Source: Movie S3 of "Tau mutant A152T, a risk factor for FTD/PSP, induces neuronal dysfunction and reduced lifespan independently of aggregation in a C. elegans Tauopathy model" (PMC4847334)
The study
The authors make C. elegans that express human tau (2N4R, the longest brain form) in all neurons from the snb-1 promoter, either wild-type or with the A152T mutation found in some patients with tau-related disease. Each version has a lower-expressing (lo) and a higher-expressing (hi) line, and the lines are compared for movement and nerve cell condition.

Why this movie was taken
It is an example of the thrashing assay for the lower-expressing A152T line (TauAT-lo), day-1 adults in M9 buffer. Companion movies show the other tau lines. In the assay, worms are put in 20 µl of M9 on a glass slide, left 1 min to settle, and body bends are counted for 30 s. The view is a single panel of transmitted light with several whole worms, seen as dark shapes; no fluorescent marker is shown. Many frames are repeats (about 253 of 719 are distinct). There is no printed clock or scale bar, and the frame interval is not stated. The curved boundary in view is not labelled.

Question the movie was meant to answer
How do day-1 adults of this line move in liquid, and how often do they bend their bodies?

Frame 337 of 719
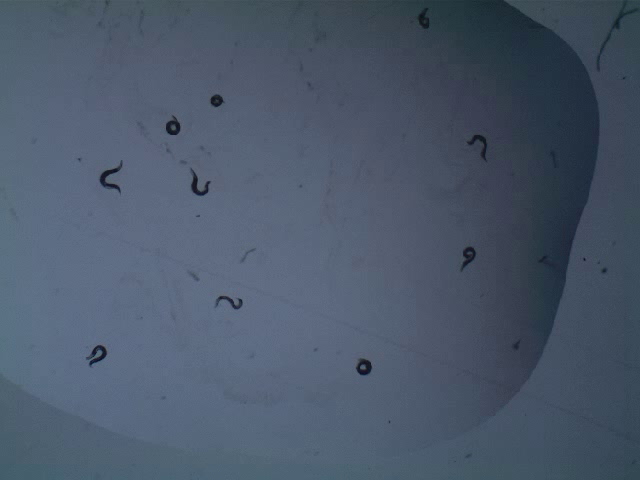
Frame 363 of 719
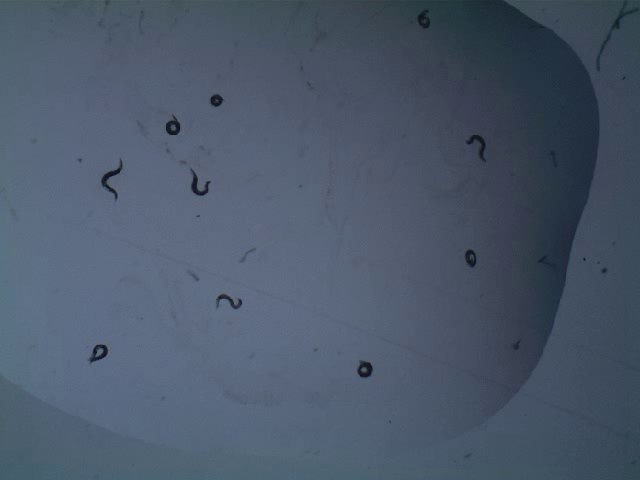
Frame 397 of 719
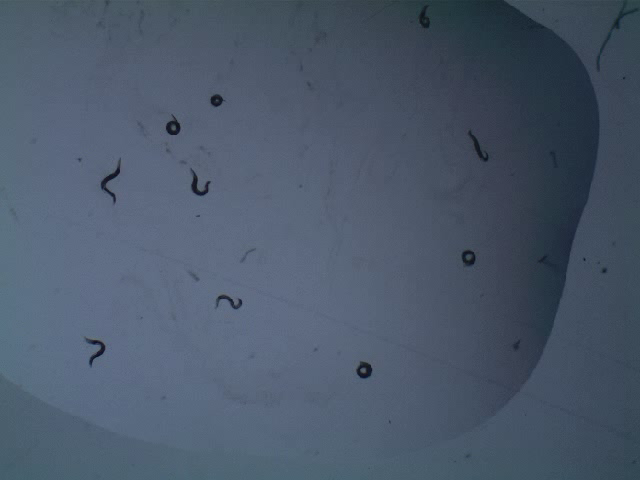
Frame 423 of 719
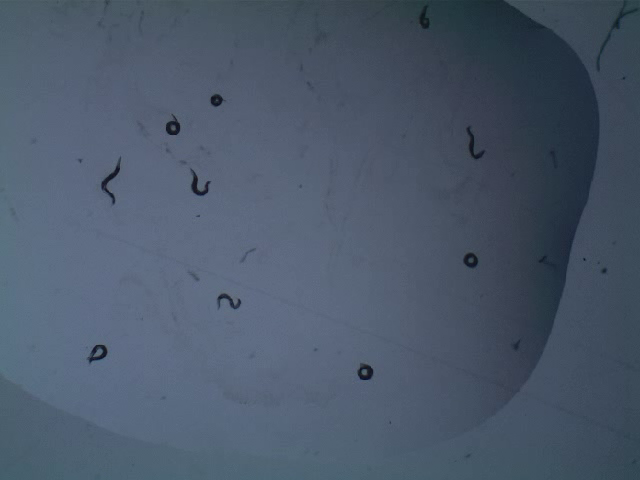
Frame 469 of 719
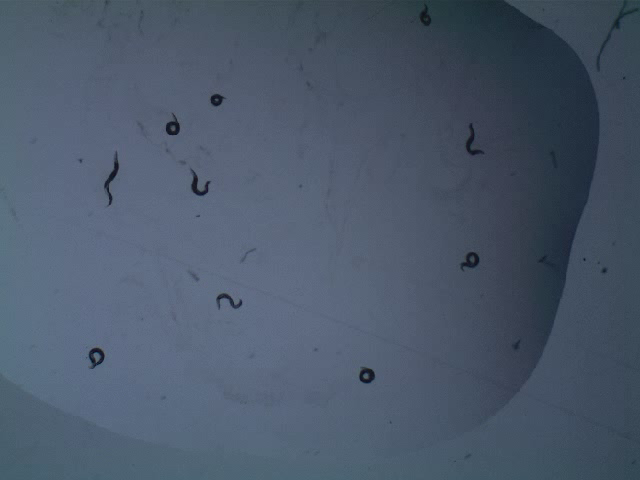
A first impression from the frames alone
A one-sided rhythm survives: repeated closing and opening with no opposite half-stroke. The worm closes its loop around 348-363, opens by 389, closes by 410-430, opens at 451, closes by 469, loosens around 491-511 and closes again by 539-561. The main bend never crosses sides in this period. The closures are roughly 50-75 frames apart (about 2-3 s if the file lasts 30 s). This looks like an oscillator with one half missing, not random twitching. A healthy swimmer alternates sides nearly twice a second. Inference: rhythmic excitation of one muscle side persists, but handover to the opposing side fails or stays below threshold, with recoil returning the body.

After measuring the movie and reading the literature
"One-sided" worm bends both ways, very slowly
A worm carrying mutant human tau that seems to flex repeatedly to one side actually passes its bend from head to tail and changes sides twice in the movie, so slowly that the chosen stretch falls between the two changes.

Tests that could not be run come first: three intervals are too few to judge periodicity, dorsal and ventral cannot be told apart, no neural or muscle activity is shown, and the time scale is assumed.

The lower-left worm does what the first reader saw. Between frames 329 and 573 its loop tightens, springs open, closes and loosens again while mid-body stays on one side. Head-tail distance is smallest at 361, 441, 473 and 535: intervals of 80, 32 and 62 frames, with only the opening at 387 large.

Over the whole movie the meaning changes. A new bend appears behind the head near frame 100, reaches mid-body at 177, the posterior third by 313 and the tail region around 377-441. Near 620 the head swings to the other side; that reversal passes mid-body at 663-691 and s=0.6 at 713, when the file is nearly over. Handover therefore happens twice, in order, about 490 frames apart. The first reader's window falls between them. At 387 the main bend and the opposite tail hook slacken together and re-form, unlike a stroke of one muscle side. The cause is unknown. Tilt may contribute; a jolt is unlikely.

How general is this? By automated count, 5 of 5 countable TauAT-lo worms changed side 0-2 times and 10 of 11 TauAT-hi worms 0-3 times (one 7), against 15-60 in 7 of 7 Tauwt-lo worms. Tauwt-hi, poorly tracked, gave 4-12. Slowness is thus shared by both mutant lines, as the paper reports. Ordered travel is less general. It is seen in 3 of 4 TauAT-lo worms with an identifiable head, one only partly; the fourth did not change side. In TauAT-hi, of 5 worms with a fairly clear head, 3 changed front before middle, though two of these had posterior changes out of order; one ran tail to head and one was uninformative. I do not extend the claim there.

The paper gives about 2 thrashes per 30 s, coiled posture and GABA cord gaps, but no waveform. The nearest work, PMC7986531, shows that worms without GABA transmission alternate slowly and unevenly. A shared cause is plausible but untested.

Verdict: opening and closing is real; a missing half-stroke is contradicted in this worm, and a regular rhythm is not shown. What is left as new is small: a few nearly paralysed TauAT-lo worms still pass a bend along the body and change side. Longer recordings with curvature maps would settle it.

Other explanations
1. One-sided oscillator with failed handover (first reader). For: mid-body same-signed throughout the window. Against: 2 handovers in the same worm, opposite bends at head and tail, whole-body slackening at 387, unequal intervals. 0.05. A weaker bias to one side within a slow wave cannot be excluded from one half-cycle, and periodicity cannot be tested with three intervals.
2. Slow posture changes without a true travelling wave (segments relaxing independently). For: TauAT-hi worms show mixed order, one TauAT-lo worm no consistent order and one no side change. Against: index-worm fronts cross in order at 6 and 4 neighbouring body positions. 0.06.
3. Rolling or tilt. For: head fades at 369-397, silhouette dips to about 175 px from about 200. Against: curvatures do not all reverse together. May add to the 387 event; alone 0.02.
4. Fluid jolt or tracking error. Against: no drift, background still, index worm uncorrelated with others; failed fits replaced with lower residuals and signs agree with raw frames. 0.02.

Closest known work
PMC7986531 (opened passages) is nearest: worms lacking GABA transmission swim slowly with alternation that persists but is less symmetric; inhibition is unnecessary for slow alternation, needed for fast. Same: slow, uneven, still alternating. Differs: GABA mutants, not tau; about 0.5 Hz under optogenetic inactivation versus roughly 0.025 Hz here (one worm, assumed 30 s file). Left as new: only that a TauAT-lo worm counted as paralytic can still pass an ordered bend and change sides.
PMC4102393 (opened passages): CeleST measures of wave initiation, asymmetry, curling; no tau.
PMC4847334 (source, opened): same strain, rates only.
PMC8560089 (abstract only): unequal bending and unbending in normal worms; a lead.
Three searches for tau worm swimming waveform found none.

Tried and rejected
First-pass tracking failed at 397-440 and was replaced. The midline fit was unreliable on a fast Tauwt-lo worm (residual 90th percentile 523), so the control is the skeleton side count (a check crashed). That count uses only non-looped frames: 4 of 9 TauAT-lo and 1 of 12 TauAT-hi worms could not be counted, and changes inside loops are missed. Wave-order test run after the first draft: supports 3 of 4 head-identified TauAT-lo worms, mixed in TauAT-hi; I dropped the claim that the wave pattern is shared by both mutant lines. Periodicity was not testable (three intervals). Dorsal/ventral side, calcium and true time scale cannot be had from this file.

